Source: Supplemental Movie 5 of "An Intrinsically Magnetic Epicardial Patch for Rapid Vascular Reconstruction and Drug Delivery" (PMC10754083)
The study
The authors 3D-print a patch (MagPatch) intended for the surface of the heart after myocardial infarction. It has black layers of the elastomer PGS mixed with NdFeB, a permanent magnet, and a white PGS-PCL layer meant to shield the field. They test how it interacts with cells and therapeutic agents labelled with superparamagnetic iron oxide nanoparticles (SPION).

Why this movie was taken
It belongs to the in vitro cell-seeding tests. Primary endothelial cells in suspension are filmed next to the MagPatch, which is the opaque black shape labelled in the frames. The first frame is labelled "ECs" (cells without SPION) and the last "ECs-SPION" (cells that have taken up SPION), so the two conditions appear to be shown one after the other. It looks like transmitted-light microscopy with no fluorescent marker. No clock or scale bar is visible in the two frames seen; frame interval, playback speed and magnification are not stated. The species of the cells is not given in the text available.

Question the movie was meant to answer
How do endothelial cells with and without SPION behave near the MagPatch?

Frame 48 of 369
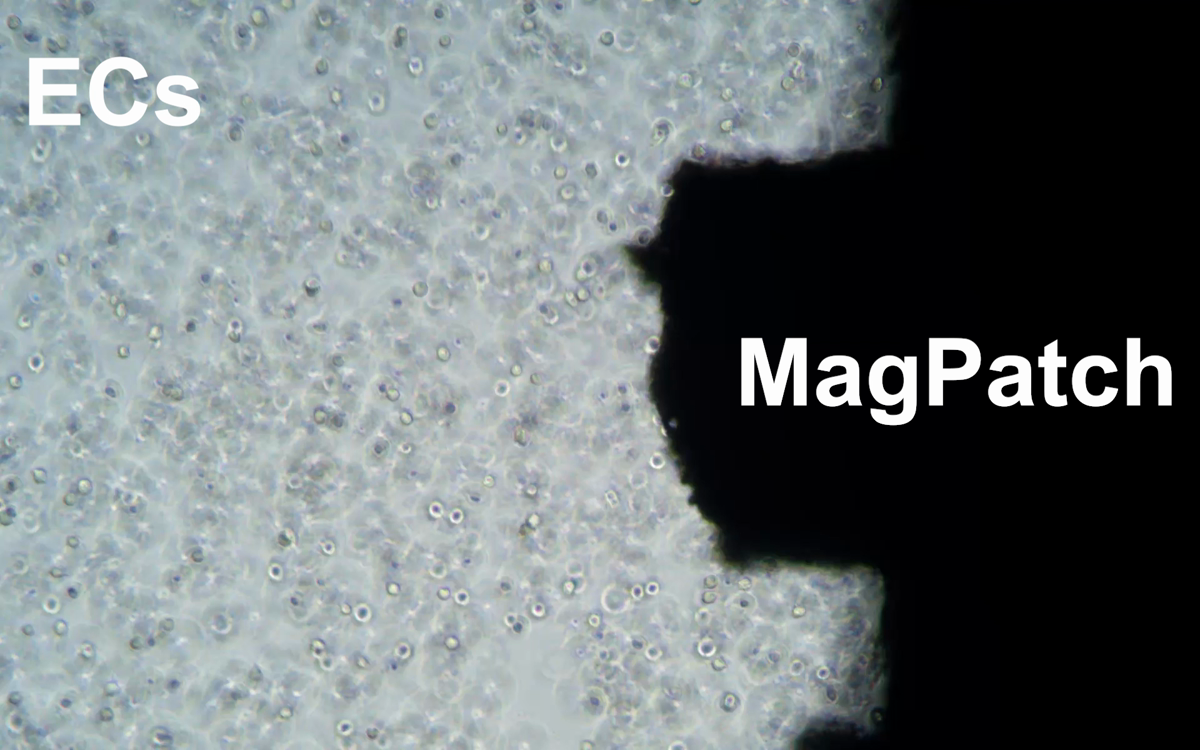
Unlabelled endothelial cells surround the MagPatch as rounded single cells, the shape these cells take when detached from a substrate and their cortical actomyosin tension is no longer opposed by spread adhesions. In a vessel they would lie flat as a monolayer, held by integrins to the basement membrane and by VE-cadherin to one another. Here some cells are sharp and others blurred, so they occupy several depths of the fluid, where gravity, convection and drag should govern their movement.

The patch's NdFeB particles supply a permanent field whose gradient should be steepest close to its edges. Cells of mostly water and protein are weakly diamagnetic, so they should feel almost no pull. SPION, which endothelial cells generally take up by endocytosis and hold in endosomes and lysosomes, would give each cell a moment that the gradient can draw on. The comparison therefore tests whether this cargo is enough to capture cells, a passive force rather than chemotaxis or crawling.

At this point the cells are scattered throughout the fluid, with no dense layer along the patch. The few touching its edge could be there by chance. This is the baseline without SPION; one frame cannot show whether cells are drifting, or whether they are viable.

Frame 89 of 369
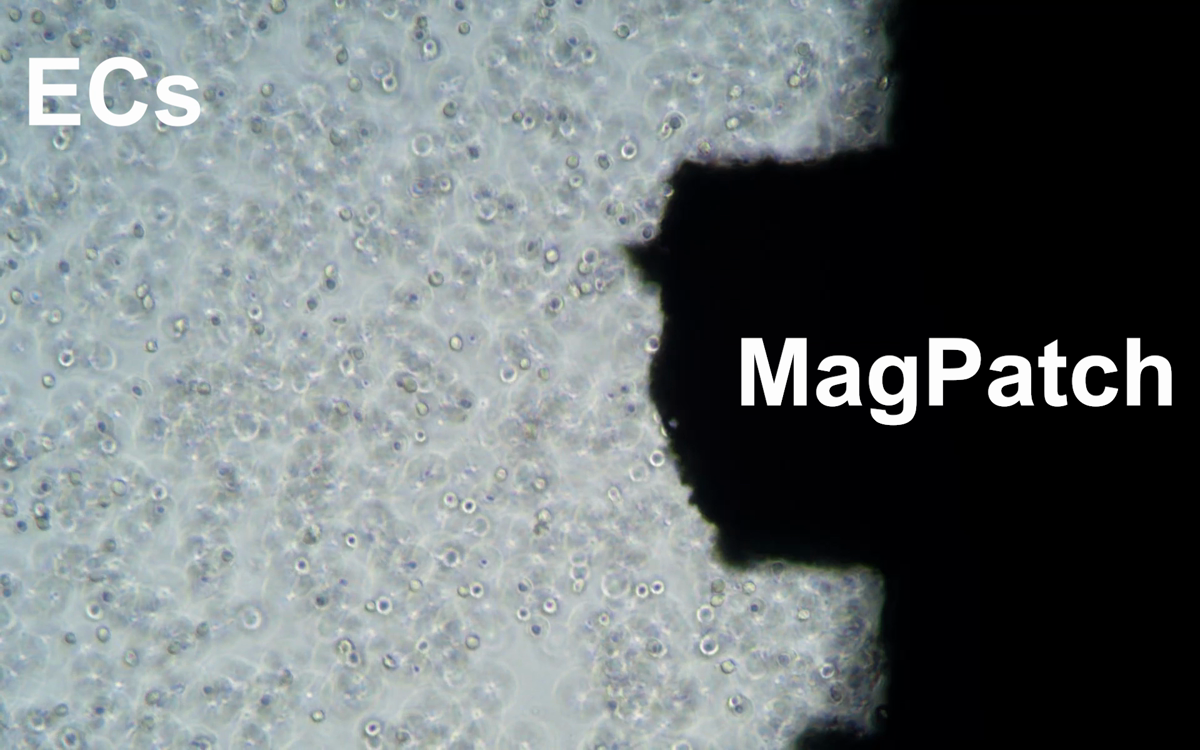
Slow fluid flow is carrying many of the endothelial cells, which answers the question of drift left open earlier. They move little at first, then pick up speed toward the MagPatch and slightly along its face. Neighbouring cells move alike and stay round, so this is passive transport rather than crawling. About a third of the cells that can be followed hardly move even far from the patch, probably because they have settled on the floor of the dish beneath the moving layer. The patch stays in place, ruling out a stage shift.

Although the direction is toward the magnet, the speed pattern argues against magnetic capture. The mobile cells far from the patch move furthest, while those beside it shift little; a pull from the patch should generally strengthen toward the edge. The fluid is probably slowing and turning aside at a solid wall, with cells following it. Evaporation, warming or a disturbance could drive such flow; the movie does not say which.

No layer of cells builds along the edge, as expected without SPION. Any later claim of capture must exceed this background drift.

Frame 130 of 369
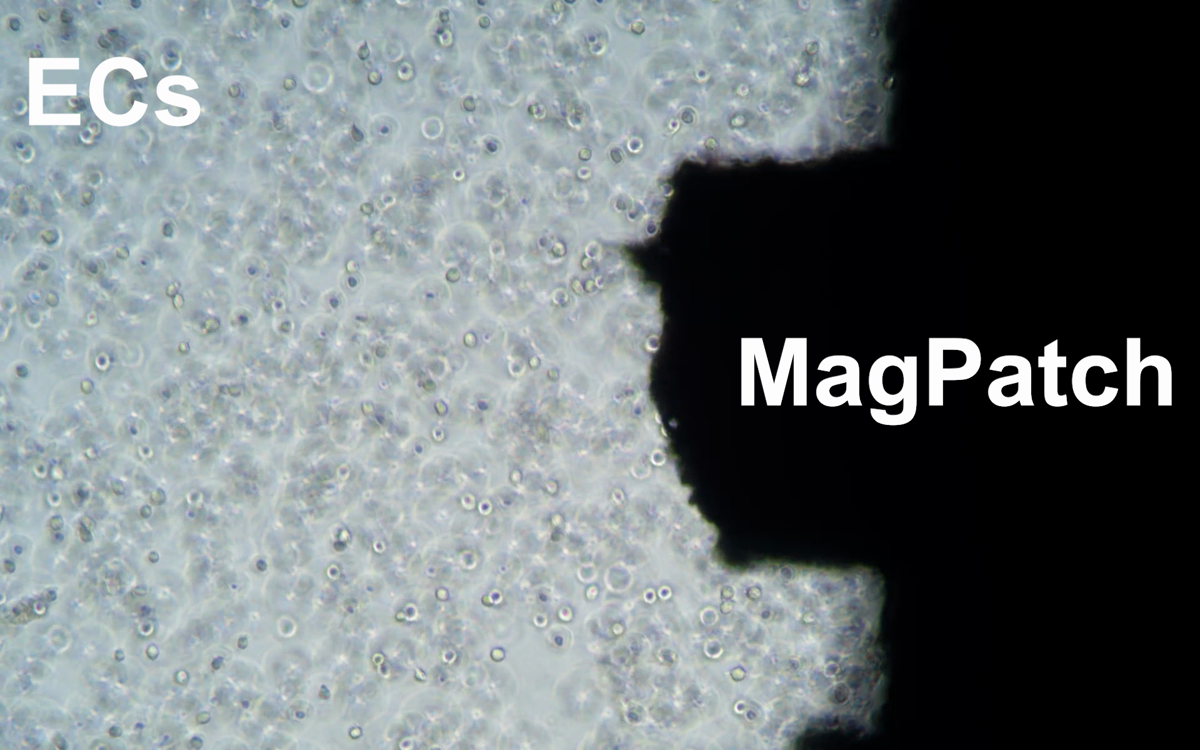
The unlabelled endothelial cells keep riding the same flow toward the MagPatch, and the flow now shows its shape: it spreads as it approaches the patch. Cells level with the upper corner move toward the patch and up, while those lower down move toward it and slightly down. That fits fluid turning aside at a blunt wall, which strengthens the earlier reading over magnetic pull. The slowing persists too: distant cells advance several times farther than cells near the patch, and a few at its edge hardly move. These may be stuck or simply sitting in stagnant fluid; the frames cannot separate the two.

The drift is continuous, perhaps easing slightly, with cells staying round and showing no spreading. A compact clump enters at the far side, probably cells that have stuck together, and moves with its neighbours.

Despite steady delivery, the edge gains no obvious layer of cells. Transport alone therefore brings them closer without visible accumulation.

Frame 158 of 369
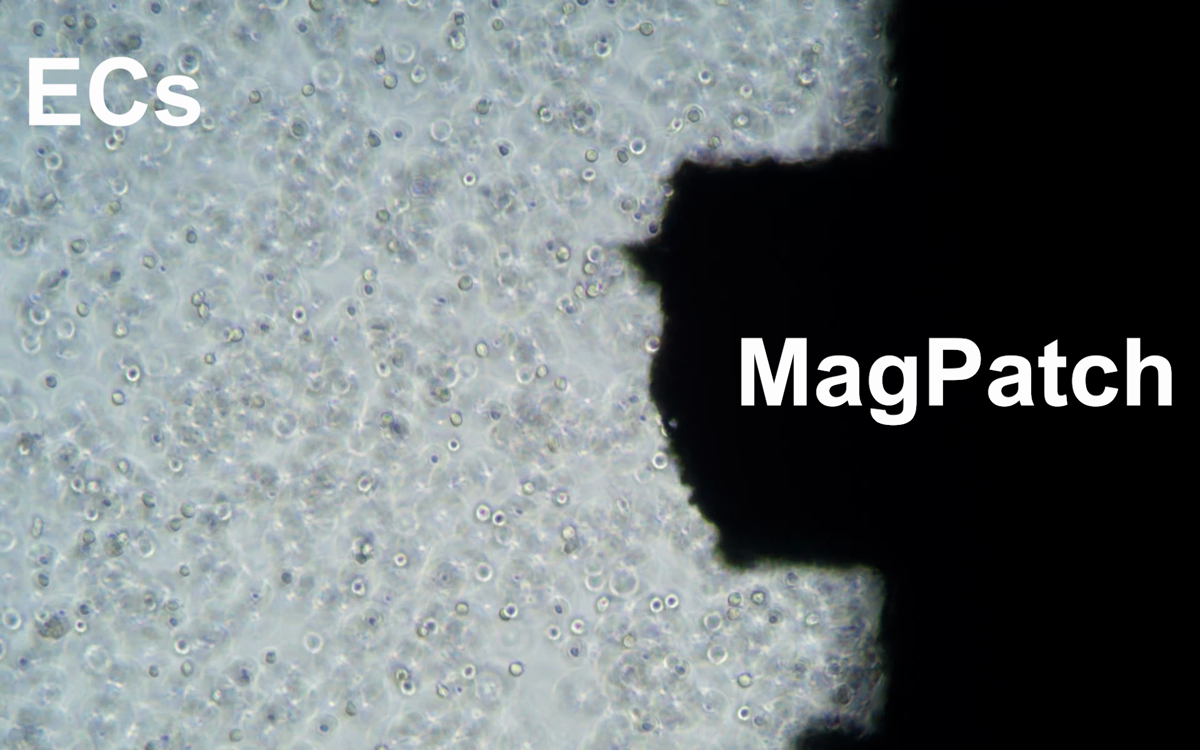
The unlabelled endothelial cells are still being carried toward the MagPatch at a fairly steady pace, but the flow has tilted. Cells at mid-height and below now move along the face of the patch as well as toward it. Those near the upper corner creep nearly straight in and no longer clearly rise, so the spreading pattern noted earlier was not fixed. The patch and its permanent field have not moved, so a changing direction points to a variable current, not a static pull.

The gradient in speed persists: far cells advance about twice as far as those midway, while several at the edge barely move, consistent with wall drag. The incoming clump looks shorter and more compact as it travels. It is probably turning in the shear, which would mean its cells are bound together, though tilting out of focus could look similar.

Cells remain round, and no dense layer forms on the patch.

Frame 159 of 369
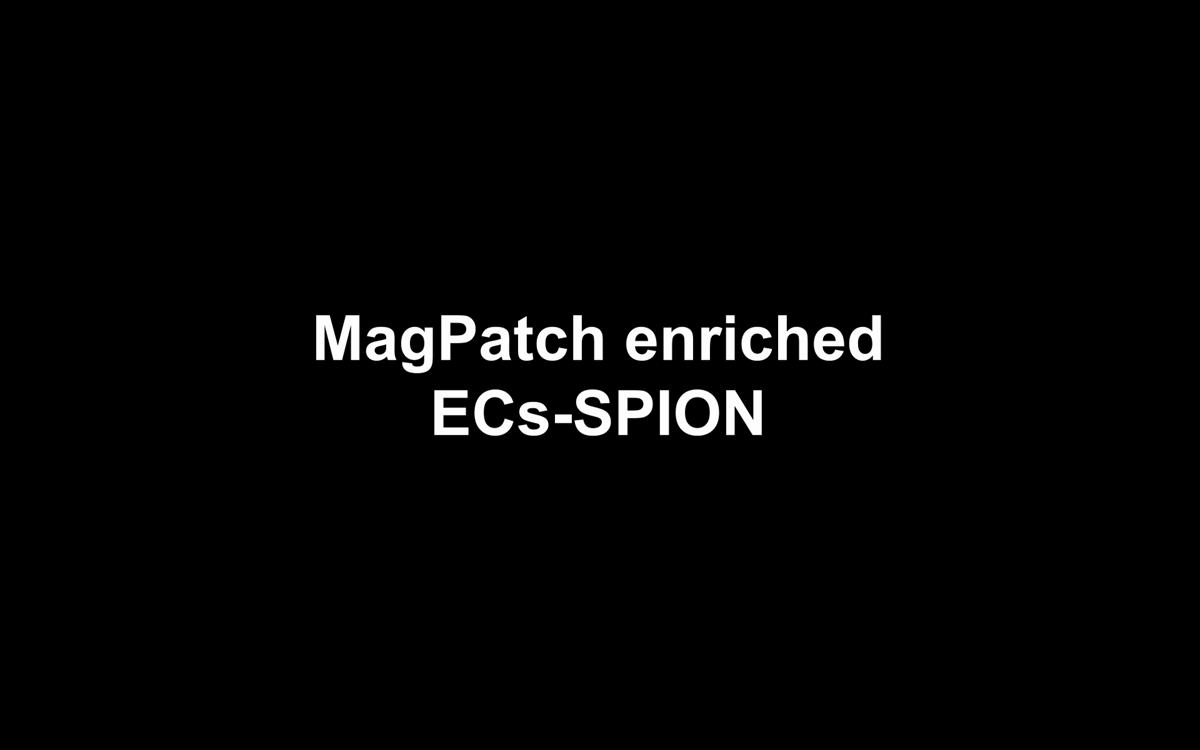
No cells are visible at this moment: a title card, "MagPatch enriched ECs-SPION", ends the unlabelled sequence and introduces endothelial cells carrying SPION. The unlabelled cells were last seen drifting with the fluid, still round and without a dense layer along the patch. What follows is probably a separate preparation, so its cells should not be read as the same ones changing, and its background flow may differ.

"Enriched" is the authors' wording, not yet something the movie has shown. If the SPION cargo does give cells enough magnetic moment, they should speed up close to the patch, where unlabelled cells slowed, and stay at its edge. Cells with more particles should move faster than equally placed neighbours, unlike the shared drift seen so far. Cells already piled up when the sequence opens would fit capture, but would not reveal how they arrived.

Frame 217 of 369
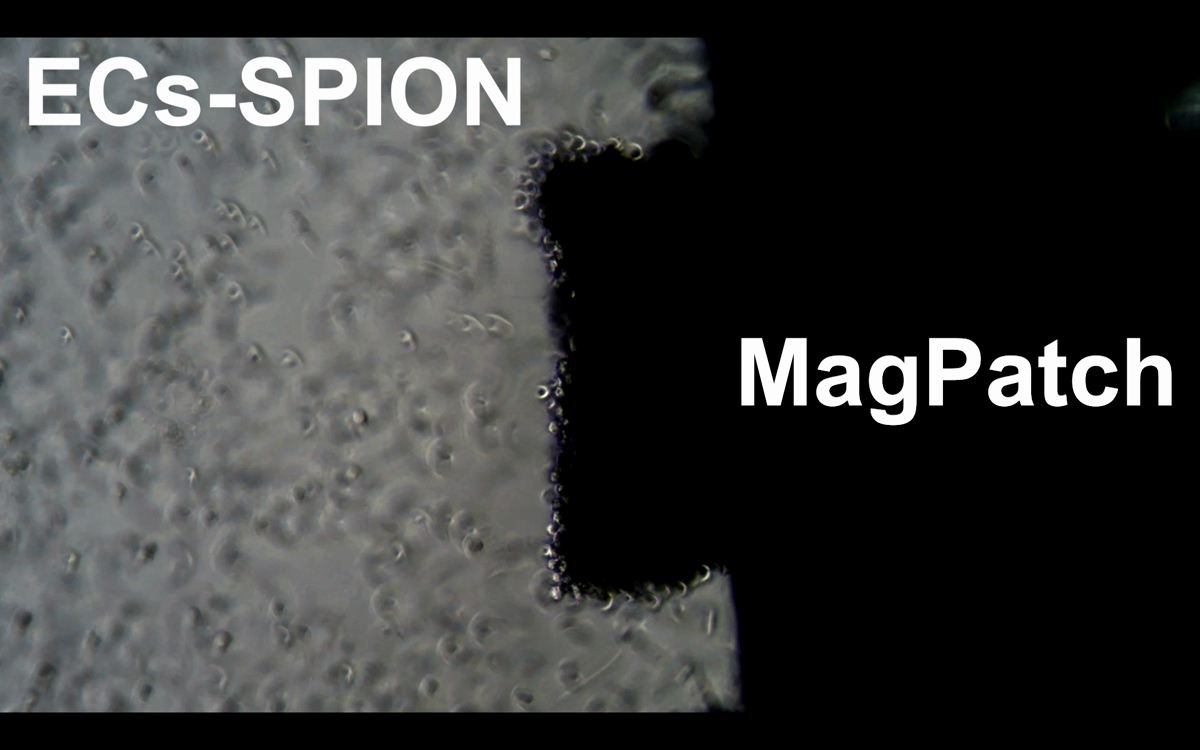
Endothelial cells carrying SPION already line the MagPatch as this sequence opens, in contrast to the unlabelled cells, which drifted in without forming a layer. They form a nearly continuous row along the face and both flanks, stacking more than one deep at the upper corner. A field gradient is generally strongest at corners, so the stacking fits magnetic holding, and cells on the flanks are hard to explain by a current striking only the face. The bound cells are still round, so they are probably held by force on their SPION cargo rather than by spread integrin adhesions.

Many cells remain in the fluid, perhaps because they carry less SPION, lie farther away or have not yet arrived. Some appear as short rows of repeated outlines, which could be magnetised cells chaining or fast cells smeared during exposure or frame blending.

Their arrival was not filmed here, and differences in cell number, seeding time or flow could contribute.

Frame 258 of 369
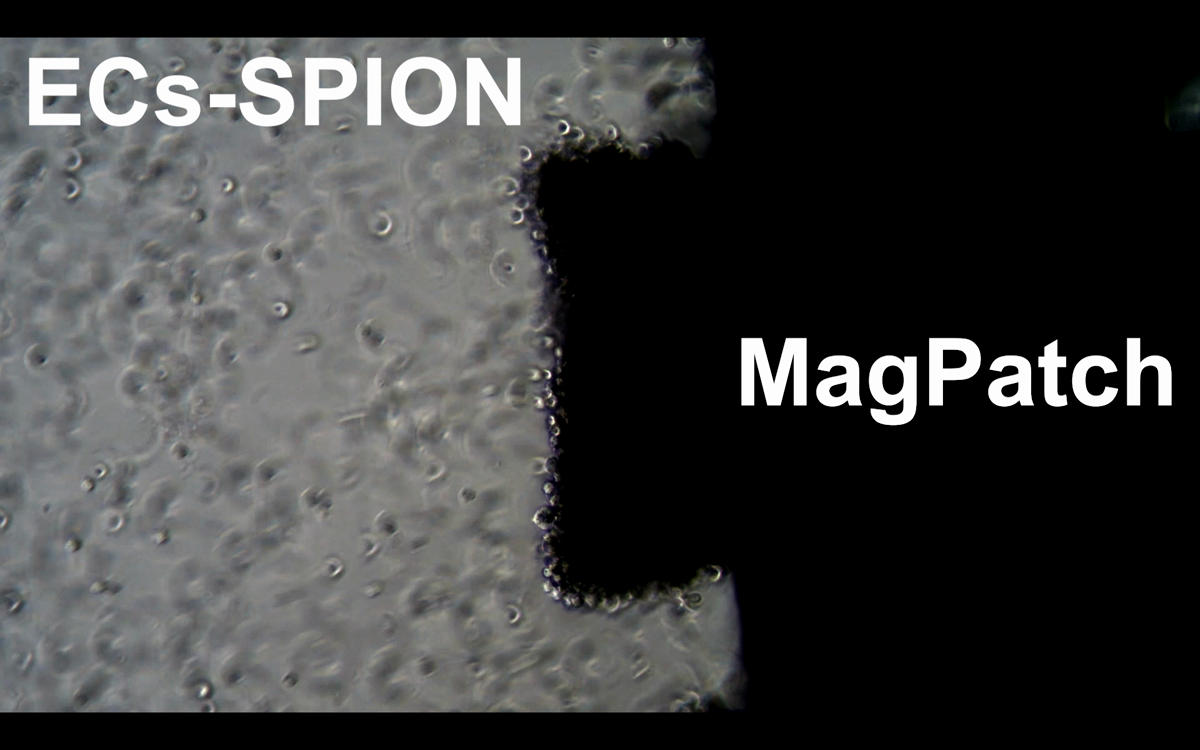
SPION-carrying endothelial cells now join the layer in view, so capture is seen and not only its result. One round cell settles on the face below the upper corner and another on the lower face within the first ten frames, and more follow; they approach, touch the row and stay there. Some sharp cells cross their last three or so cell diameters as a streak ending on the row, within one displayed frame, while neighbours move much less. That selective jump is what a steep gradient pulling on SPION cargo should produce. It is not universal: blurred cells, probably above or below the patch edge, often slow or linger there.

The free cells also drift toward the face almost without pause, while swaying back and forth along it together. The shared sway is bulk fluid motion, and explains the repeated outlines better than chaining. The drift could be current, long-range pull or both; its average slowing near the wall favours current for most cells.

The row survives this motion and extends further outward at the upper corner and mid-face. Many cells remain free, so capture is far from complete.

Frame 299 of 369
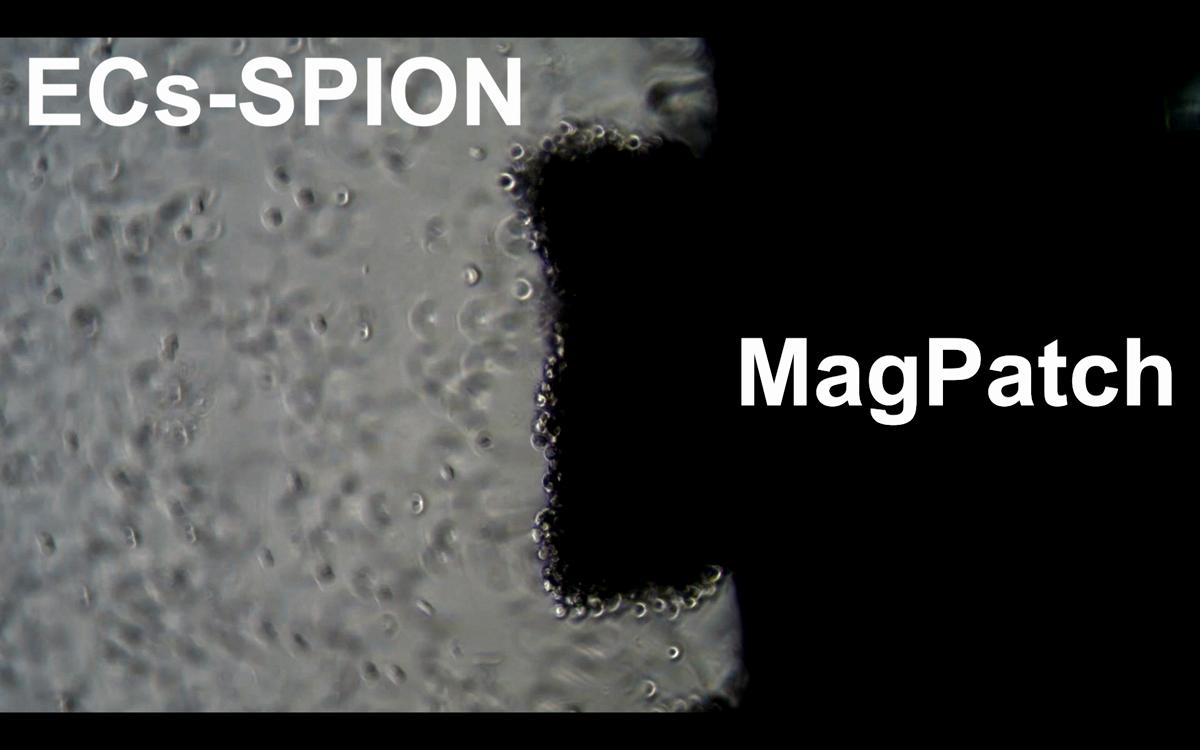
More SPION-carrying endothelial cells are captured, and the layer grows fuller. Single cells can be followed onto the upper corner, mid-face and lower face, where they stop while free cells keep swaying around them; a large round cell that joins the upper corner early in the interval holds its place to the end. One cell on the lower face covers its last three cell diameters within three frames, faster than the general drift, as a short-range pull would predict. Others reach the row at the pace of the drift or more slowly, perhaps because they carry less SPION.

The free cells still move toward the face on almost every frame, with a sway and a weaker net drift along it that sometimes smear them steeply. Such motion should shear loosely held cells off, so the persistence of the row strengthens the case for retention, though drag is weaker in the slow fluid at the wall.

The outer part of the layer gains most. Cells outside the first row cannot be held by sticking to the patch material alone; the gradient probably still reaches them, perhaps helped by attraction between magnetised neighbours, but cell-cell stickiness remains possible. No bound cell visibly spreads, so firm adhesion is not shown.

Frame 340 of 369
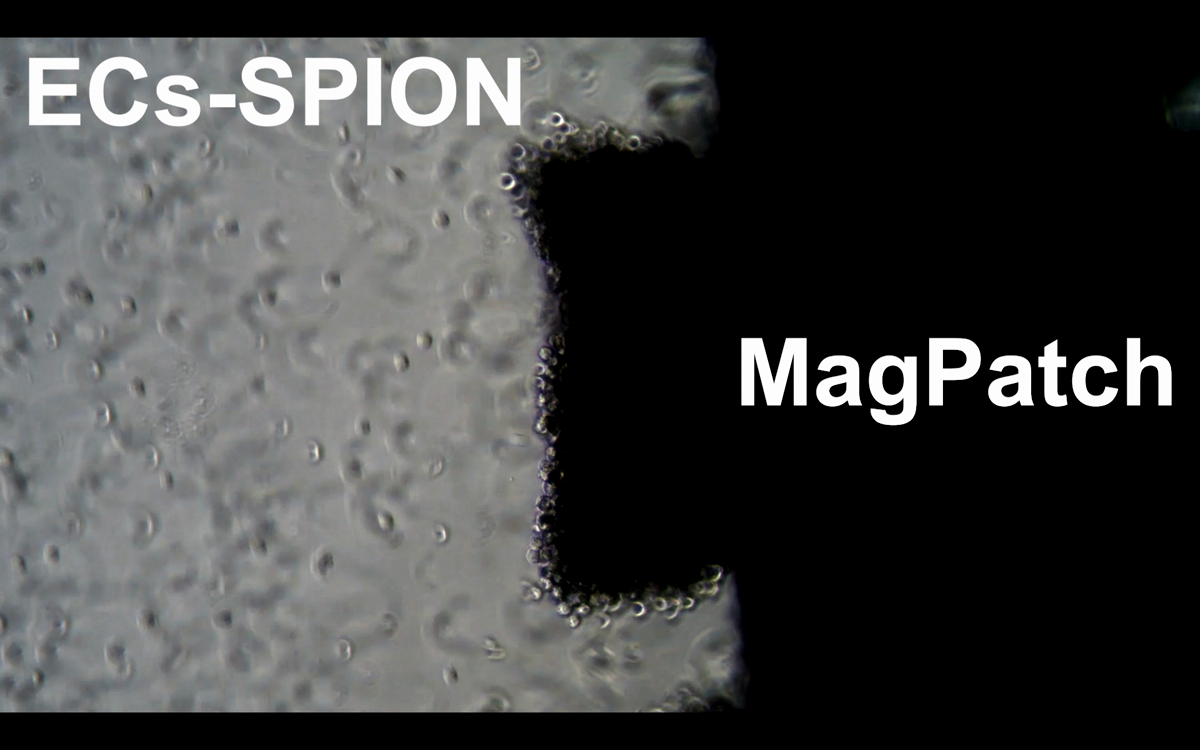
The MagPatch goes on capturing SPION-carrying endothelial cells, but its layer now gains little. One round cell approaches the upper face, quickens over its last two cell diameters and docks there around frame 308. Others settle on mid-face and at the lower corner, and one below the lower flank moves up against the general drift along the face and joins the row. Capture on that flank is hard to blame on the main current, although fluid in the recess there could circulate differently. Recognisable bound cells keep their places, with only small shifts in the outermost ones.

Free cells still drift toward the face, more slowly than when the sequence opened. They crowd back in front of it early in the interval, then thin out. Redistribution by flow accounts for the crowding; with arrivals continuing, removal by capture may contribute to the thinning, though cells leaving focus would look similar. Fewer and slower arrivals would explain the small gain, as would burial of new cells among old ones.

Some blurred cells reach the patch outline and linger without joining, so they probably lie above or below its edge; low SPION loading could also let cells escape. Bound cells stay round, with no visible spreading.

